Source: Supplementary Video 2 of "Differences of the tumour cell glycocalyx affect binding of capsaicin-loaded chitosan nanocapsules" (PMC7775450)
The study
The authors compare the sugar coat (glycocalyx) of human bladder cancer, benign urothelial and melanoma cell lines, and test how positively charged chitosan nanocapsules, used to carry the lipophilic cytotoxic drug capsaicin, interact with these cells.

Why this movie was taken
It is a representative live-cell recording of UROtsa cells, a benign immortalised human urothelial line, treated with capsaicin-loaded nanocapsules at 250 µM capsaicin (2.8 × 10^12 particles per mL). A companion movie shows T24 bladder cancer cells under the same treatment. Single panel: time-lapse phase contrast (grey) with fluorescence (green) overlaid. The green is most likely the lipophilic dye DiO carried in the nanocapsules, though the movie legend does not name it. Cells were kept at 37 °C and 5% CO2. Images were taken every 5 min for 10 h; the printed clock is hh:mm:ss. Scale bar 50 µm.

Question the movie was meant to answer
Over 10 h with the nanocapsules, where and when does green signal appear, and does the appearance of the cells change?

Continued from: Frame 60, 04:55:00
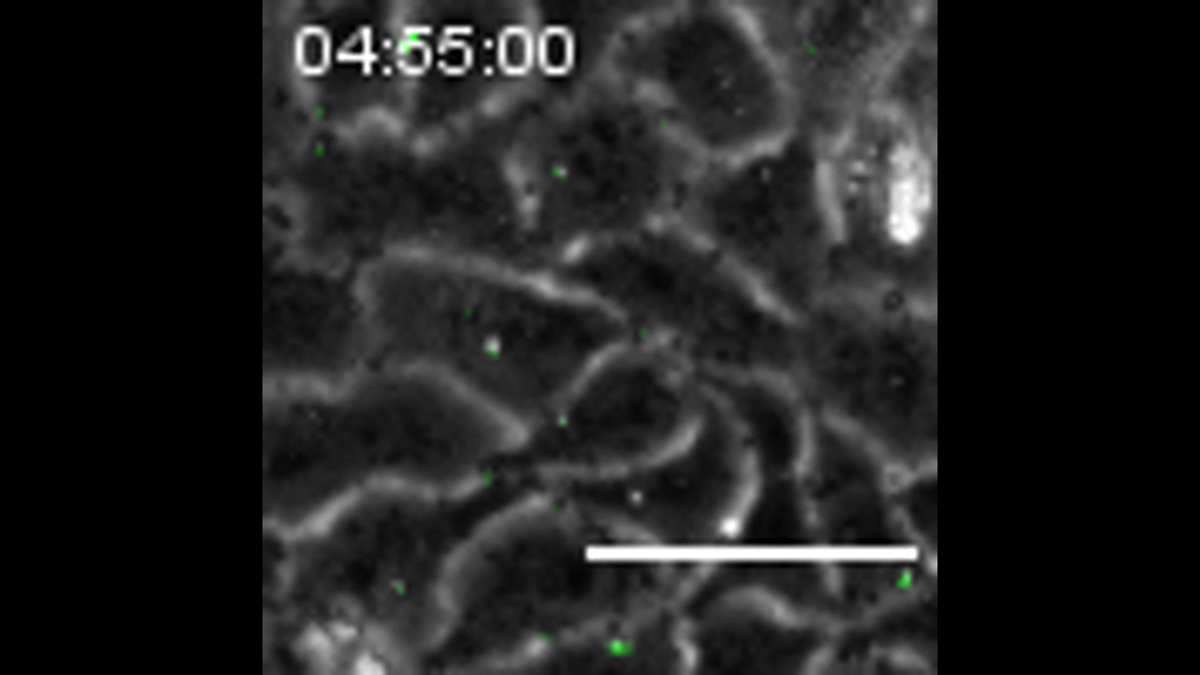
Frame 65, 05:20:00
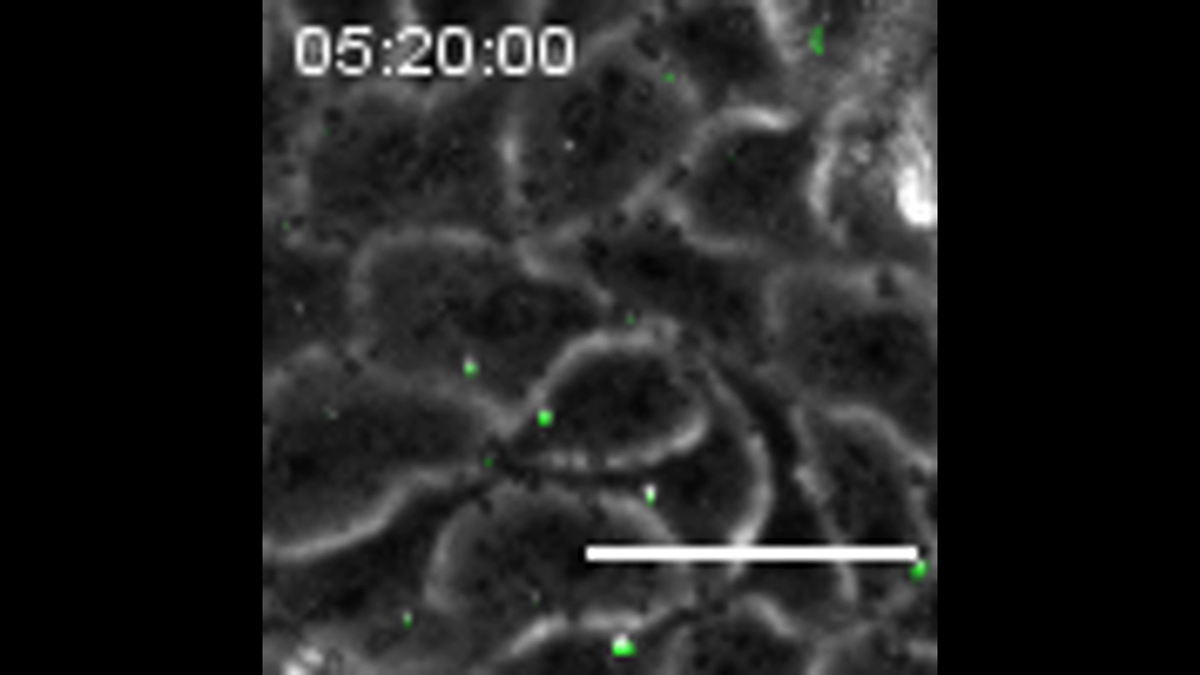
The UROtsa sheet now concentrates label in particular sites instead of gaining many new ones: about thirteen puncta are detectable, close to the earlier fifteen, but several are brighter. A faint spot at the tapered end of the central leaf-shaped cell strengthens from 05:00 and stays strong. In the cell below it, a phase-bright granule with no label at 04:55 carries label by 05:10 and keeps it. Endosomes fusing or continuing to collect capsules would explain this, as would growing clusters on the glycocalyx; focus may add to it. In the cell above, the labelled granule shifts several micrometres, perhaps by vesicle transport or with the moving cell. The upper-central cell's granule persists but its label again drops below detection.

In the upper sheet, an oval cell retreats while two neighbours expand into its place, one border advancing roughly 5 µm, mostly after 05:10. Another cell gains a squared corner. Coupled retraction and spreading preserve the sheet, and no additional cell rounds up or detaches, so rising label still lacks visible toxicity.

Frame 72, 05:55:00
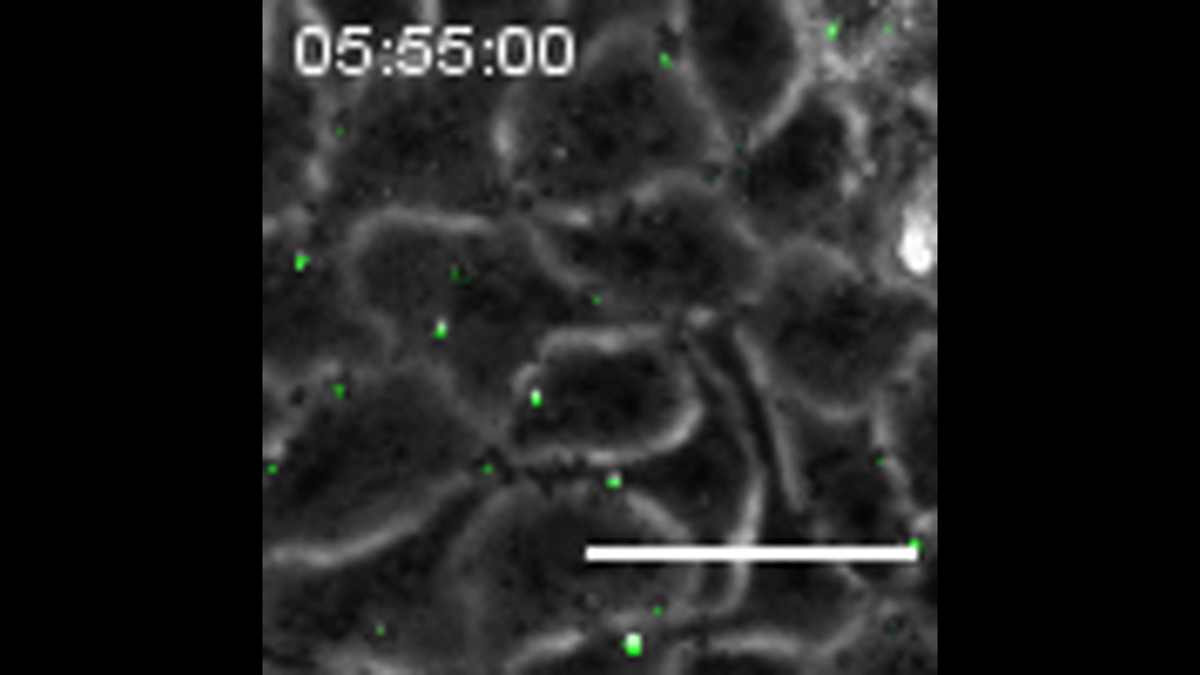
The UROtsa sheet is exchanging neighbours quickly in its upper part without opening a gap. A dark cell beside the granular debris withdraws its rounded side by roughly 10 µm, mostly between 05:30 and 05:40. The cell below arches into the ceded space and the one above wedges down to a point, so three cells now nearly meet there. Local adhesion release with actomyosin contraction, matched by lamellipodial spreading, would explain this, although overlapping edges could hide part of the retreating cell. The central cell with label at its tapered end becomes blunt and box-like from 05:40, yet keeps its labelled spot.

Capsule label rises modestly, from about 13 to 18 detectable puncta, including new or stronger ones in the left-hand cells. One punctum creeps about 5 µm along the central cell's lower border in 35 min, too slow for sustained microtubule transport; it probably moves with the membrane or cortex, or intermittently as an endosome. Puncta also overlie the granular region, but no new cell detaches, so toxicity remains unproven.

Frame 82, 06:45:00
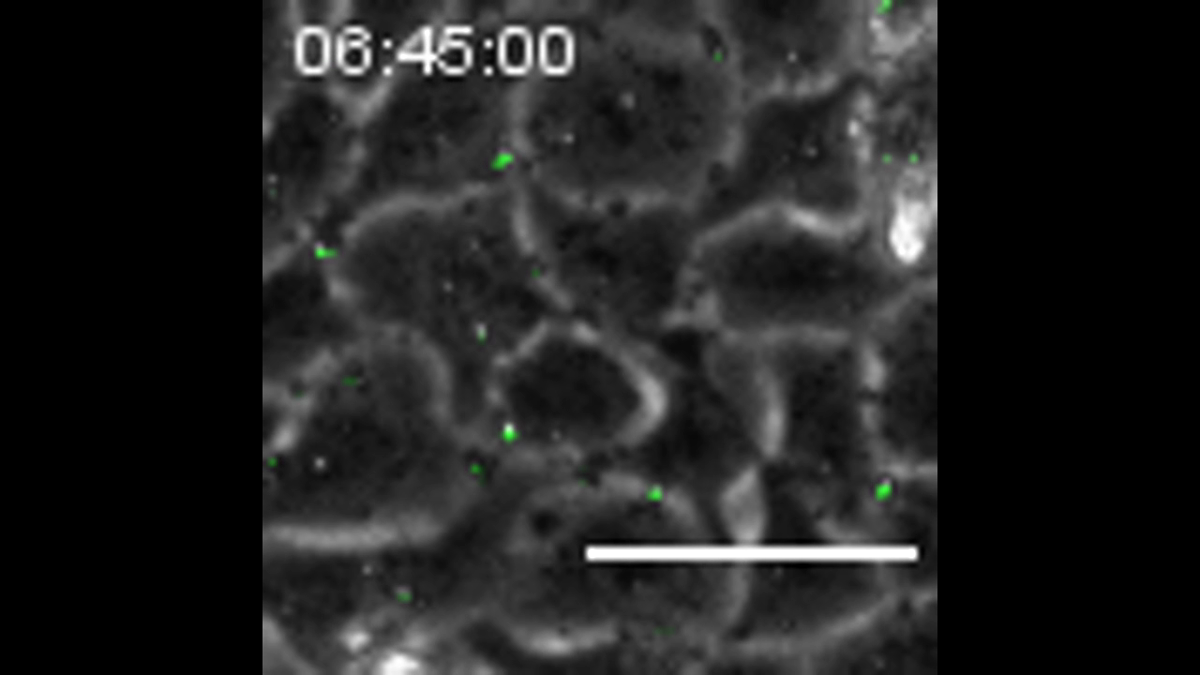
The UROtsa cells right of centre rebuild their contacts around a narrow dark cleft, which may be a gap or a thin, compressed cell. The cell above it flattens its domed lower edge, which rises about 10 µm, mostly between 06:10 and 06:30, and extends sideways as the oval central cell retreats. The cell below sends a pale lobe across the cleft from 06:20, leaving a small dark triangle by 06:30. Lamellipodial spreading, perhaps under a neighbour, would explain this. Where the cleft ends below, a thin ridge swells into a diamond, probably a membrane fold or overlapping lamella. In the upper sheet, the wedge that nearly created a three-cell meeting point withdraws.

Detectable label peaks around 06:00–06:10 and then dims by about a third, to about 16 puncta, partly because one bright spot leaves the field. A punctum persists at an upper junction from 06:25 and strengthens, while the boxy cell, now rounder, keeps its spot. Refractile bodies grow at the lower edge, possibly a dying cell or debris, but no visible neighbour detaches.

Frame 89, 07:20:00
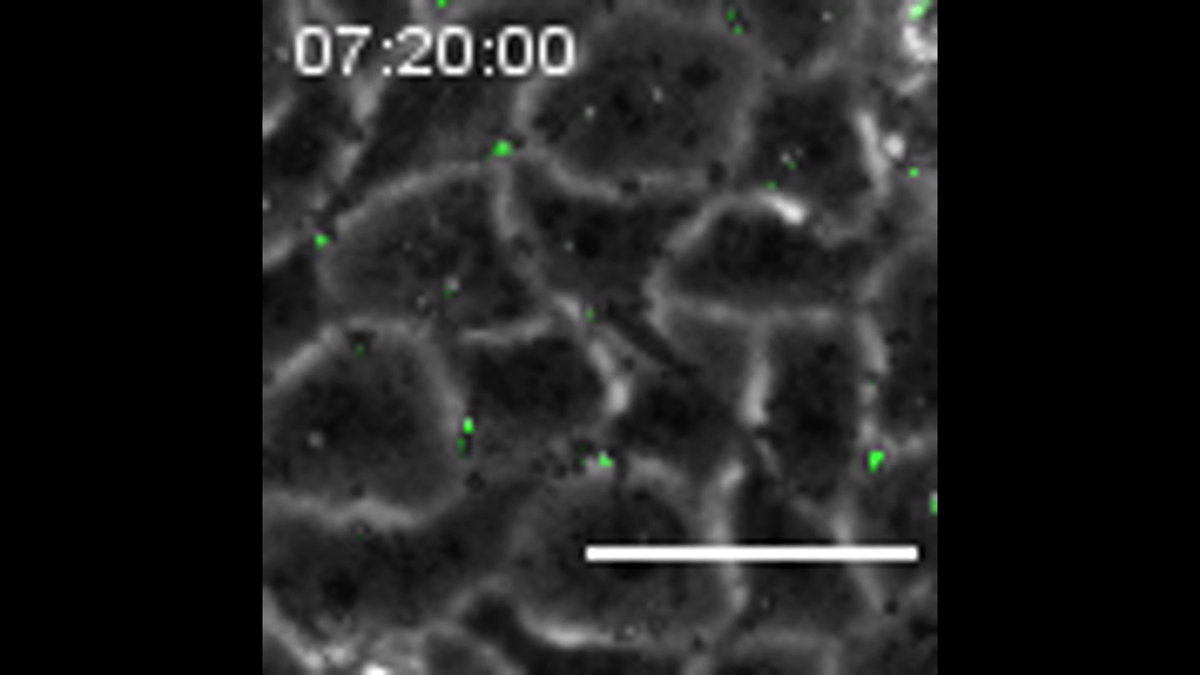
The central boxy UROtsa cell gains a new neighbour, showing the sheet can still exchange contacts after 7 h. At 06:45 a tongue of the cell above separates it from the large cell to its left. From about 07:00 the tongue withdraws, the boxy cell loses its scalloped left border, and by 07:20 it spreads against the large cell beneath a nearly straight upper border. Coupled retraction and lamellipodial spreading probably drive this, though overlap could hide part of the tongue.

The boxy cell's capsule punctum moves about 6 µm left with its advancing corner, supporting attachment or internalisation. Another punctum creeps about 8 µm along the lower border, still slow enough for membrane or cortical flow. Total label is roughly level, at 16 to 18 puncta, with no diffuse stain.

Right of centre, the dark cleft narrows to an oblique slit as adjoining cells extend over it, and the diamond collapses to a ridge by 07:00, as a transient fold would. No visible sheet cell rounds up or detaches.

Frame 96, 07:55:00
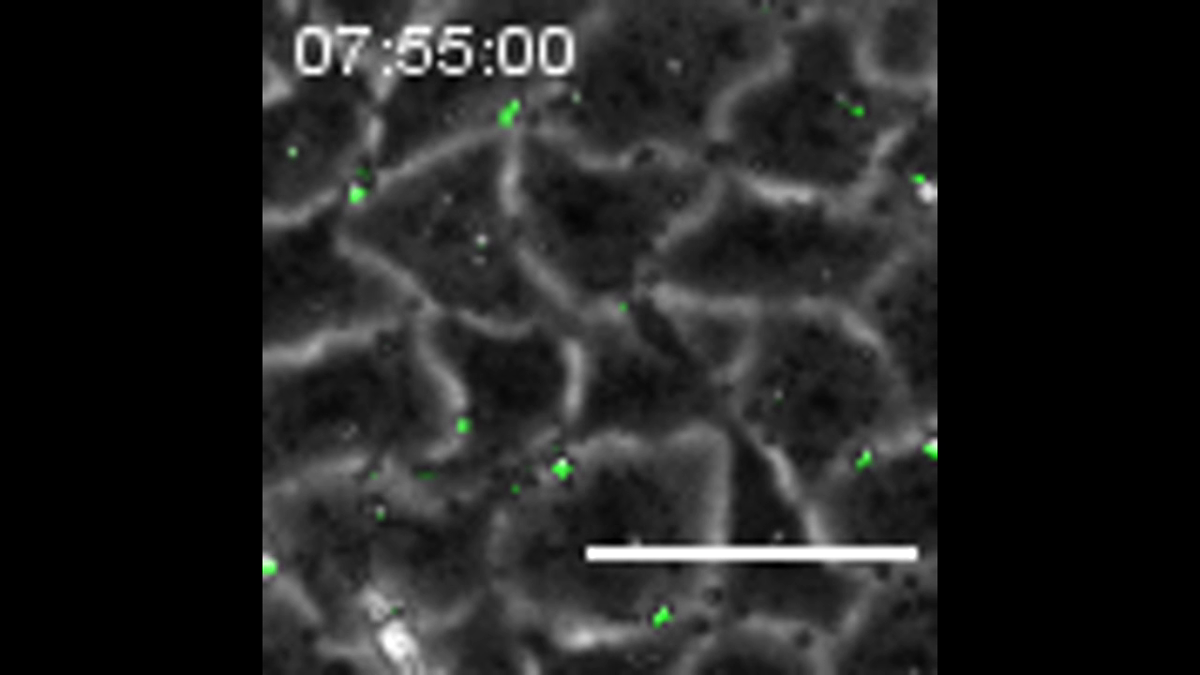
The UROtsa sheet is still exchanging territory after nearly 8 h. At the left, a dark cell drives a wedge roughly 10–14 µm between two neighbours, mostly between 07:30 and 07:40, while the large labelled cell below flattens. Right of centre, a narrow rectangular cell broadens and bulges toward the cleft, which persists. Lamellipodial spreading coupled to neighbour retraction is the likely mechanism, although overlapping edges could mimic it.

The boxy cell's right border shifts left and straightens. The punctum at its lower corner moves about 6 µm with it, so this capsule cluster is probably bound near the junction or held in a vesicle there. The number of labelled spots stays near 18, but their summed brightness rises by about a third, so established sites are still gaining label: a faint spot at the base of the lower central cell becomes strong from 07:50, perhaps by clustering, vesicle fusion or better focus.

The refractile body at the lower left, now in view, is only about 5–7 µm wide, favouring debris or a shrunken dead cell. No neighbour visibly detaches.

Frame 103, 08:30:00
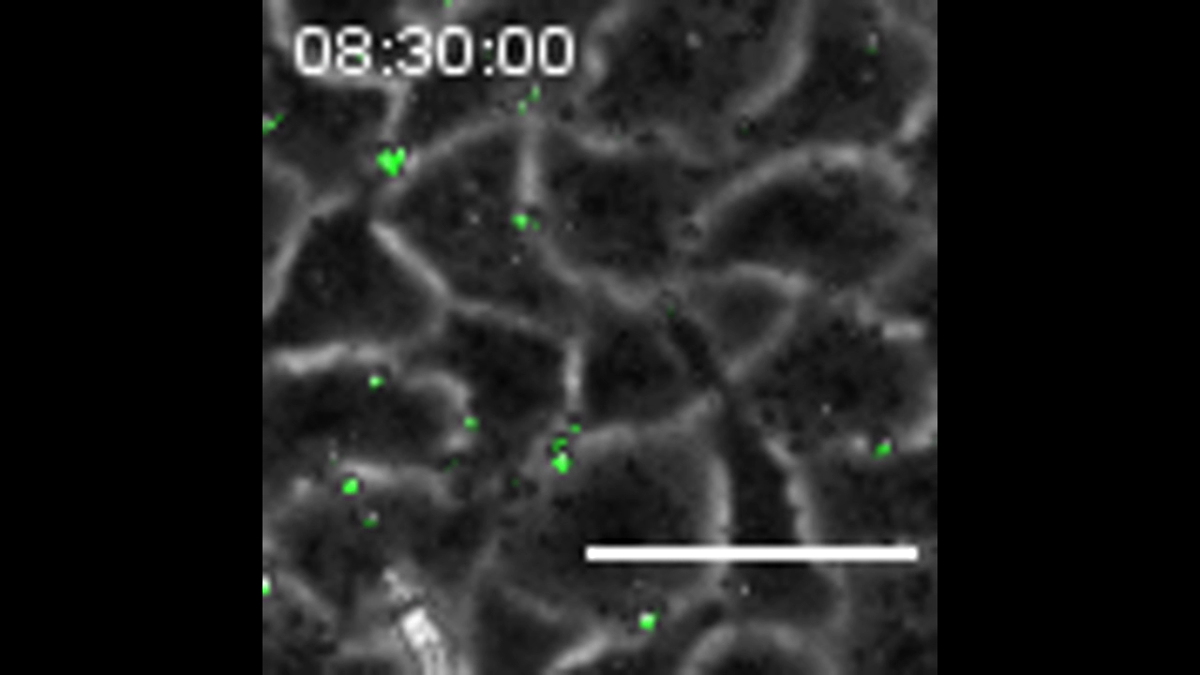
The UROtsa cells are concentrating capsule label at a few retained sites rather than gaining many more. Detectable puncta stay near 16–18, but a spot and its faint satellite at the triangular cell's upper-left junction become one larger cluster by 08:25, probably through clustering or vesicle fusion. The triangular cell is the one whose phase-bright granule has been labelled since 03:40; it has kept that granule through nearly 5 h of shape changes, so the capsules there are firmly held. The granule now moves about 3–4 µm to the cell's right border, mostly after 08:10, and its label jumps several-fold at 08:25. A vesicle travelling to the border and fusing or meeting more label there would explain this, as would a surface cluster joining another, so internalisation is favoured but unproven. The upper junction's label dims, perhaps by defocus.

Neighbours are still trading territory. The elongated cell at upper right raises a dome, mostly after 08:10, and the narrow rectangular cell fans into a triangle. The dark cleft now runs unbroken into the dark cell below, which favours a thin, squeezed process of that cell over a gap. No cell visibly detaches.

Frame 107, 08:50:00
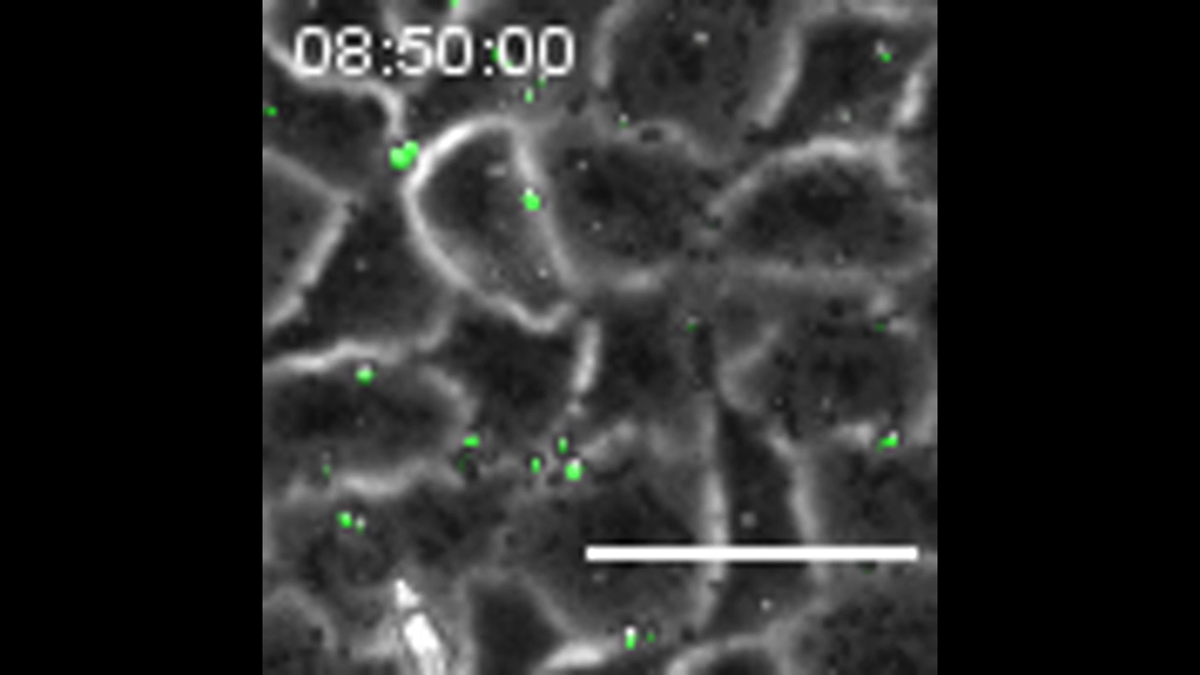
The triangular UROtsa cell is rounding up: it pulls its pointed left tip back about 5 µm and a smooth, bright rim closes around it, starting near the tip at 08:40 and thickening most between 08:45 and 08:50. Rising cortical tension with partial adhesion release would explain this. Mitotic entry, the start of detachment or another reversible contraction all remain possible; broader border brightening suggests focus adds to the effect. The capsule cluster remains at the junction, now just outside the rim, which favours attachment there over storage inside this cell. The granule-associated label instead travels with the cell's right border. Total label stays roughly level, so the rounding does not follow a visible jump in uptake.

Right of centre, a bright border cuts across the dark cleft by 08:40, leaving the lower dark cell tapered below a faint remnant. That process may have retracted or been covered by spreading neighbours, so its earlier continuity was brief. No cell has detached.

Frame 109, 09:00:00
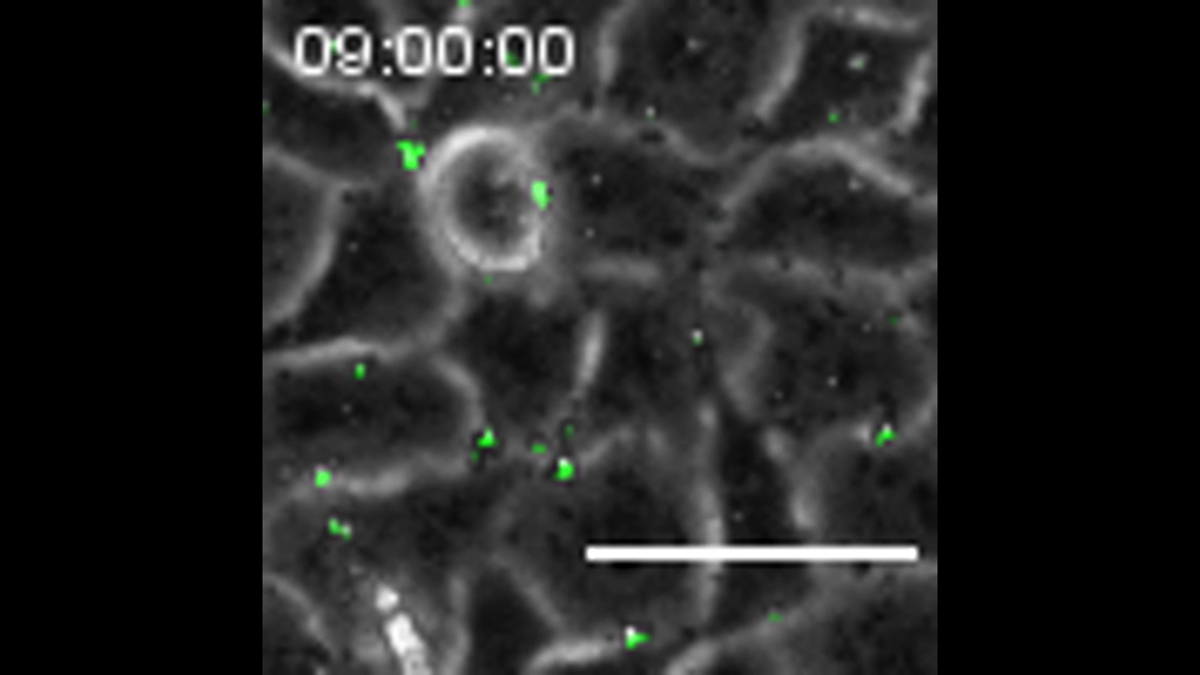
The triangular UROtsa cell completes its rounding within 10 min, which now favours mitotic entry over another reversible contraction. It pulls its lower end up first: by 08:55 this region is thin and granular, and by 09:00 a body about 32 µm long has become a smooth, thick-rimmed ball of about 20 µm. Cortical actomyosin tension and rising internal pressure, with partial release of substrate adhesions, would drive this. A grey margin persists below and around it, probably retraction fibres, residual footprint or neighbours' edges. The smooth contour resembles the earlier dividing cell more than the lumpy dying one, but no metaphase plate is resolved, so early detachment remains possible.

The capsule cluster stays at the junction as the cell withdraws. The other labelled granule now sits in the cell's rim, consistent with cortical attachment or a peripheral vesicle. One faint punctum on a left-hand border brightens from 08:55, but total label is roughly level and the surrounding sheet remains attached.

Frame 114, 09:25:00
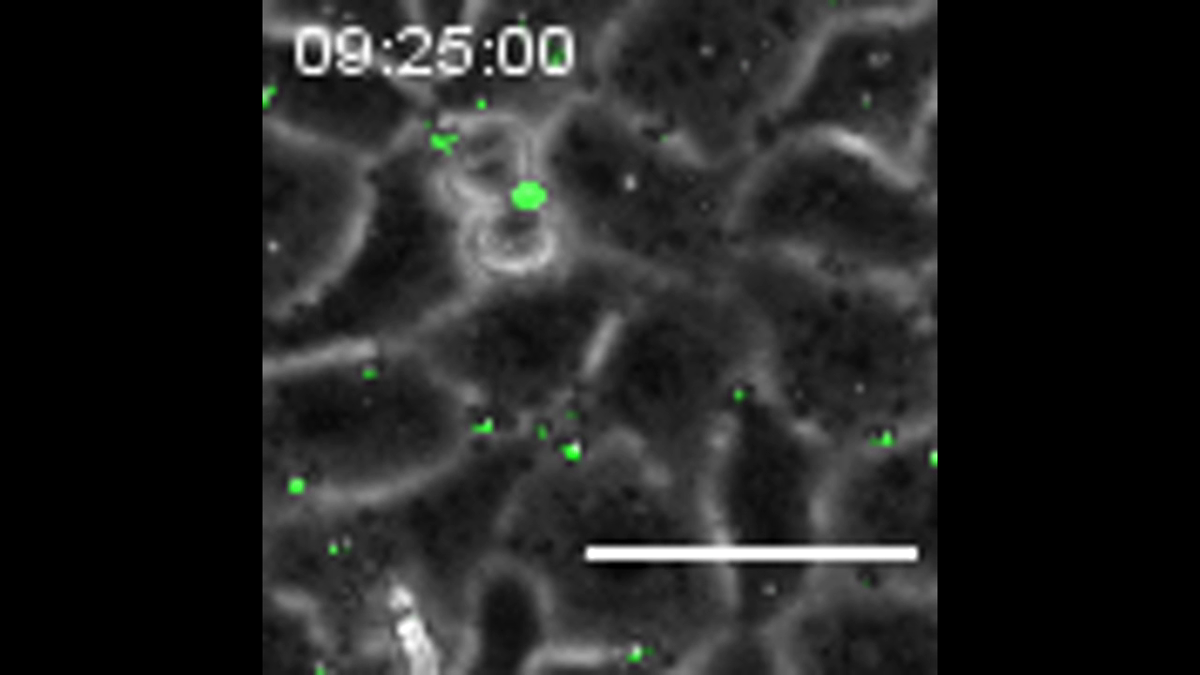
The rounded UROtsa cell was in mitosis and is now dividing, so a cell carrying capsule label can still segregate its contents and ingress a furrow after more than 9 h of treatment. It stays a thick-rimmed ball of about 20 µm until 09:20, then becomes two touching lobes by 09:25. The long rounded phase fits assembly and checking of the spindle, and the abrupt split fits anaphase followed by contraction of an actomyosin ring. Bar-like structures in the daughters are probably chromatin; final abscission is not shown.

The rim label, carried in with this cell's own granule, already lay near the future division plane. By 09:25 it sits at the furrow as a spot about 5 µm wide, and its summed brightness triples within 5 min. Cortical flow toward the ring may have gathered surface clusters or peripheral vesicles there, though the label moving into focus could enlarge the spot.

Right of centre, a phase-bright granule already labelled at 09:00 travels about 10 µm to the dark cell's tip, mostly after 09:10, by vesicle transport or with moving membrane. Outside the furrow, label stays roughly level, and no cell detaches.

